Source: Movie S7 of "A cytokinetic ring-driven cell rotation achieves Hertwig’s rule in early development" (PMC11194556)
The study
The authors ask how a dividing cell sets its division axis relative to its own shape. They film early C. elegans embryos, which divide inside an eggshell, and alter microtubule pulling forces at the cortex or non-muscle myosin II (NMY-2). The cell studied is AB, the anterior cell of the two-cell embryo.

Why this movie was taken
It is the control, with normal NMY-2, for temperature-sensitive nmy-2 mutants filmed at 25 °C. The embryo is compressed so that AB has a long and a short axis in the dorsoventral/left-right (DV-LR) plane. It carries GFP::tubulin, which labels the mitotic spindle, and Lifeact::mKate2 (F-actin, not shown). Single panel: GFP::tubulin in AB, apparently in inverted grey (dark = more signal), projected from spinning-disc z-stacks onto the DV-LR plane. The cell outline is not shown, and which image direction is DV or LR is not labelled. The clock runs 00:00 to 03:26 (mm:ss) over 23 frames, about 9 s apart on average. Scale bar 10 µm.

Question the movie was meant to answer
How do the orientation and length of the AB spindle behave over time in a compressed control embryo at 25 °C?

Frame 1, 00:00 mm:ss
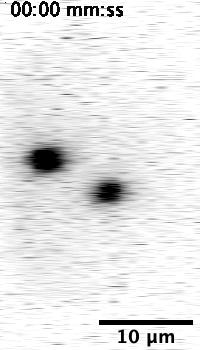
AB, the anterior cell of the two-cell embryo, is entering mitosis with its two centrosomes already apart. GFP::tubulin marks them as two compact asters about 7.5 µm apart, joined by a line tilted roughly 25–30° from the image horizontal. Little tubulin lies between them, so a dense bipolar spindle has not clearly formed. AB is therefore probably in late prophase or around nuclear envelope breakdown, although neither nucleus nor chromosomes are labelled. One aster is stronger, which may mean more microtubules or simply less signal lost with depth.

Centrosomes nucleate microtubules that will build the spindle and also reach the cortex. In C. elegans, cortical dynein, anchored by GPR-1/2 and LIN-5, pulls on these astral microtubules; in many cells longer microtubules or unequal pulling turn the spindle toward the long axis. NMY-2 drives cortical contraction, flow and cytokinesis, and can also rotate AB's spindle through chiral cortical flows.

Compression against the eggshell gives AB a long and a short axis in this DV-LR plane, so the starting tilt tests whether the spindle turns to match shape, and when relative to its elongation. With normal NMY-2 at 25 °C, this embryo sets the baseline for the mutants. The outline is not shown, so the tilt cannot yet be related to the long axis.

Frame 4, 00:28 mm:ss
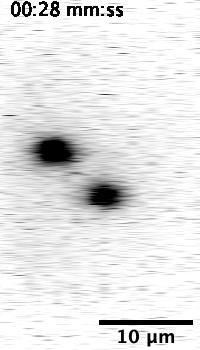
AB is building its spindle, and the spindle axis is already turning before any elongation. GFP::tubulin between the two centrosomes rises several-fold above the nearby cytoplasm, mostly in the first 20 s, while the outer sides of the asters change much less. This fits microtubules filling the nuclear region after envelope breakdown, so AB is probably in prometaphase rather than anaphase. The weaker aster also gains tubulin, consistent with growing microtubule nucleation at a maturing centrosome, though a change in depth could contribute.

Meanwhile the line joining the poles steepens from about 28° to about 42° from the image horizontal, at about 0.5° per second. The poles move in opposite directions about a nearly fixed midpoint, which points to a torque on the pair rather than drift of the whole cell. Pole spacing stays near 7–7.7 µm; the slight shortening late in the interval could be spindle assembly drawing the poles together or tilt out of the projection plane.

Dynein pulling on astral microtubules is a likely source of torque. Chiral cortical flow is possible, but in AB it is best known from cytokinesis. Without the outline, rotation toward the long axis is not yet shown.

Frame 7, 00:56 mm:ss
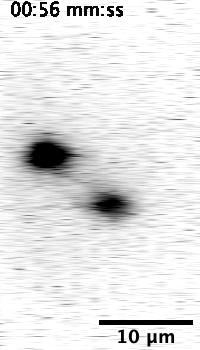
AB's spindle stops turning and begins to lengthen. The steady rotation does not continue: the axis swings back from about 42° to 35–38°, most of it early on, then holds with only small wobble. Balanced cortical pulling on the two asters could produce this pause, but without the outline it cannot be called alignment with the long axis.

Pole spacing stays near 7 µm at first, then rises to about 8.6 µm in roughly 20 s as the asters move apart. The tubulin between the poles no longer rises much and is not lost as they separate, so a spindle still links them. The lengthening could be spindle growth pushing the poles outward, dynein pulling on astral microtubules, or early anaphase. A spindle tilting back into the projection plane would also lengthen it. Chromosomes are unlabelled, so anaphase is not established.

The larger aster enlarges slightly. The smaller one dims a little but still holds more GFP::tubulin than at the start, at a similar imaging depth, so its earlier gain is largely kept, as expected of a matured centrosome.

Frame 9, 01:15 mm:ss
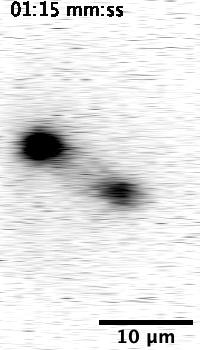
AB's spindle keeps elongating while it turns back toward its starting tilt. Pole spacing grows from about 8.6 to 9.5 µm, roughly 0.05 µm per second, as the axis falls from about 38° to 30°. Lengthening over successive time points fits early anaphase, with cortical dynein pulling the asters apart and midzone sliding possibly helping. The tubulin linking the poles holds steady rather than rising, which argues against continued spindle assembly as the main cause; a spindle settling into the projection plane is not excluded.

The earlier steepening was therefore a transient swing, and the pause at 35–38° was not a stable endpoint. Fluctuating or unequal pulling on the two asters could reverse the torque; chiral cortical flow is another candidate, but cortex and outline are not shown.

Both poles also shift together by about 1 µm, mostly in the last 10 s, suggesting a net pull on the spindle or movement of the cell. The smaller aster dims slightly without spreading, as it moves about 1 µm along the imaging depth away from the stronger one, so depth is enough to explain it.

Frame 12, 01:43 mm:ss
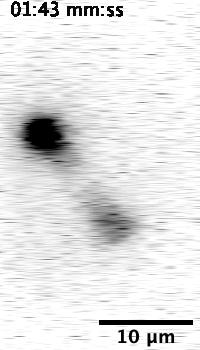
AB's spindle is now turning and elongating at once, most likely in anaphase B. Its axis steepens from about 30° to 52° from the image horizontal, mostly in the first and last of three steps, while pole spacing grows steadily from about 9.6 to 12.2 µm. That is roughly 0.09 µm per second, nearly twice the previous rate. The tubulin between the poles falls by about half as they separate, so late spindle assembly is unlikely, though chromosomes remain unlabelled.

Dynein pulling on astral microtubules can both separate and turn the poles. NMY-2-driven cortical flow could also turn the spindle, but the cortex is not shown. Its chiral form skews AB in this plane in uncompressed embryos, whereas no obvious skew was seen there in slightly compressed ones (PMC7394549), so chirality alone is a weak explanation here. The return toward the starting tilt was only a brief reversal.

The weaker aster travels over 3 µm, the stronger just over 1 µm, suggesting unequal pulling or added movement of the cell. The weaker one spreads and fades without moving deeper, which fits expansion or loosening of its pericentriolar material in anaphase. The stronger aster is too bright in this display to show a similar loss.

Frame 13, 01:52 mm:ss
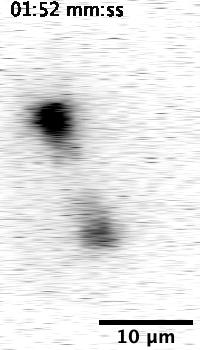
AB's spindle makes its fastest turn so far while anaphase elongation continues. Its axis steepens from about 52° to 68° from the image horizontal in 9 s, nearly 2° per second. Pole spacing grows from about 12.2 to 13.1 µm, close to the previous rate, so turning has sped up without a matching jump in elongation.

Both asters now move by similar amounts, nearly 2 µm each and mostly sideways to the axis, about an almost fixed midpoint. This points to a torque acting on both ends and argues that the previous interval's unequal pulling or cell movement was temporary. Dynein pulling on longer astral microtubules, now probably nearer the cortex, could turn the spindle toward the long axis; NMY-2-driven chiral flow remains possible. Without the outline or cortex, neither is established.

The weaker aster is slightly more compact, so its earlier spreading is weak evidence for pericentriolar breakup.

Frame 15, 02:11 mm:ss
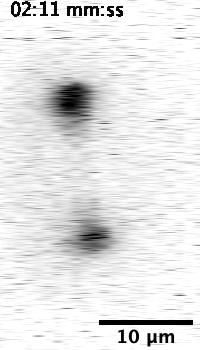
AB's spindle keeps turning and elongating in late anaphase, but the turn slows. Its axis steepens from about 68° to 74° and then 81° from the image horizontal, roughly 0.7° per second, less than half the previous rate. Pole spacing meanwhile grows steadily from about 13.1 to 15 µm, still near 0.1 µm per second. A falling torque near a preferred axis would explain this, but so would greater drag on a longer spindle or weakening cortical flow. Without the outline, alignment with the long axis is not shown.

The stronger aster now does most of the moving, about 3 µm, against less than 1 µm for the weaker one. This reverses the earlier imbalance, so the uneven movement switches ends. Unequal dynein pulling or a shift of the cell could cause it.

The stronger aster loses GFP::tubulin throughout the interval, perhaps as its pericentriolar material begins to disassemble. The turn also carries it about 2 µm along the imaging depth, toward the side where the other aster had looked weaker, while the weaker aster moves slightly the opposite way and does not fade. Depth may therefore explain much of the difference.

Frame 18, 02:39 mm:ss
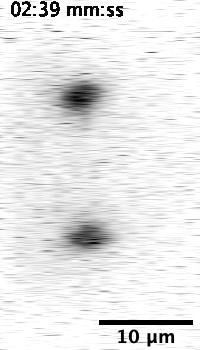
AB's spindle finishes turning and stops elongating, probably as the cell passes from late anaphase into telophase. The axis steepens from about 81° to 87° from the image horizontal in the first 10 s, then stays within about 1°. Pole spacing levels off at 15–15.3 µm. Rotation and elongation thus end almost together, so the pulling and sliding forces are probably balanced, weakened or limited by the space in the cell.

This hold, unlike the early pause at 35–37°, comes at nearly full spindle length, as expected if the spindle has settled along AB's long axis. The streaked blur suggests that imaging depth runs along the image horizontal; if AB was squeezed in that direction, its long axis would lie close to the final axis. The outline is still needed to confirm this.

The stronger aster shrinks mainly along the spindle axis and fades, as centrosomes flatten and disassemble at mitotic exit in other work. The weaker aster brightens briefly, then dims, so brightness alone is weak evidence.

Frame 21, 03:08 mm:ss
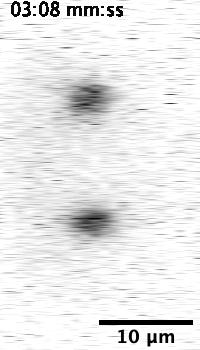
AB's spindle holds its new orientation, but its poles now come closer together in the DV-LR plane, probably during telophase. The axis stays within about 86–88° from the image horizontal, with only wobble, while pole spacing falls from about 15 to 13 µm, mostly in the first 10 s and then more slowly. The plateau at 15–15.3 µm was thus a maximum rather than a lasting length in this plane.

The spindle is probably tilting along the anterior-posterior axis, which this projection hides. In other compressed embryos AB's spindle skews by about 37° in the anteroposterior-dorsoventral plane during cytokinesis (PMC7394549), and in this study's compressed control filmed in both planes the DV-LR spacing falls while the true distance between poles still grows. A tilt of about 30° would suffice here without any real shortening. Centrosomes relaxing inward as cortical pulling weakens remain possible, but nothing in this plane shows it.

One pole moves inward by about 1.5 µm; the other shifts mainly sideways, by about 1 µm, so cell movement may contribute. That second aster also spreads slightly and fades, consistent with centrosome disassembly or a depth change, whereas the first only fluctuates.

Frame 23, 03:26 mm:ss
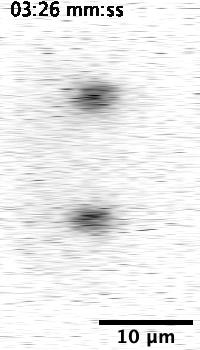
AB's spindle poles now hold both their orientation and their spacing in this plane, as expected for late telophase after the main pulling and sliding forces have subsided. The axis drifts only about 3°, from 88° to just past vertical in the image, and pole spacing remains close to 13 µm. The fall in spacing has therefore largely stopped. A spindle held at a tilt along the anterior-posterior axis would give this plateau, as would centrosomes settling in the two forming daughter cells. Both asters still carry GFP::tubulin, and their small brightness changes do not show further disassembly.

Across the movie, AB's spindle turns by just over 60°. The early swing of about 14° was mostly undone; the lasting turn came with anaphase elongation from about 9.6 to 15 µm. This timing fits either cortical pulling on astral microtubules or NMY-2-driven flow, so the mutants are needed to separate them, and the cell outline to confirm long-axis alignment.

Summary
The two centrosomes of AB organise its spindle. Their astral microtubules let cortical dynein pull on it, while NMY-2 can turn it by driving cortical flow; GFP::tubulin shows the poles but neither force directly. At 00:00 the poles are about 7.5 µm apart and tilted about 28° from the image horizontal. By 00:28 tubulin has filled the space between them, as expected of spindle assembly, and the axis has swung to 42°, but it returns to about 30° by 01:15, so this early turn does not last. Elongation starts before 00:56 (8.6 µm), then speeds up, probably in anaphase B. Most of the lasting turn comes with it: 68° and about 13 µm at 01:52, and 87° and 15 µm at 02:39. Turning and elongation stop almost together. Pole spacing in this plane then falls to about 13 µm by 03:26, probably because the spindle tilts along the anterior-posterior axis, while the axis holds near vertical, ending slightly past it. Shape-dependent pulling would fit this sequence, but so would myosin-driven flow.

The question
The movie answers the question clearly for timing and partly for orientation. In this compressed control embryo, AB's spindle turns by just over 60°, mostly between 01:15 and 02:39, while its projected length roughly doubles from 7.5 to 15 µm. The frames at 00:56, 01:52 and 02:39 show turning and elongation together; those at 02:39 and 03:26 show the new axis being held as the projected spacing falls. Alignment with the long axis is likely but not shown here, because the cell outline is missing; in the study's compressed control with a visible outline, the spindle ends along the long axis, perpendicular to imaging depth. This movie alone cannot separate pulling from NMY-2. In the partner nmy-2(ts) movie the spindle is still only about 40° from horizontal at 15 µm, which favours a role for NMY-2 in the turn, but each movie shows one embryo and lengths are projected.

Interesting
First, the spindle swings about 14° and back before its lasting turn. Early torque may be weak or fluctuating, with stable orientation requiring anaphase forces. The reversal is clear, its cause uncertain. Tracking poles in 3D in many embryos, with and without GPR-1/2, would test this.

Second, pole spacing falls by about 2 µm after its maximum, without loss of orientation. Tilt along the anterior-posterior axis is the likelier cause: AB skews that way in compressed embryos (PMC7394549), and in this study's two-plane compressed control the true pole distance grows while the DV-LR spacing falls. Real shortening is not shown here. Measuring 3D pole distance in this embryo alongside a membrane marker would decide.

Third, the asters start unequal in GFP::tubulin and become nearly equal as the turn brings them to the same imaging depth. Depth therefore probably explains much of the difference. It does not explain everything: the weaker aster spreads and fades in anaphase without moving deeper, and both asters end dimmer, as expected when centrosomes begin to disassemble. Imaging from the opposite side, with a pericentriolar marker such as SPD-5, would test this.

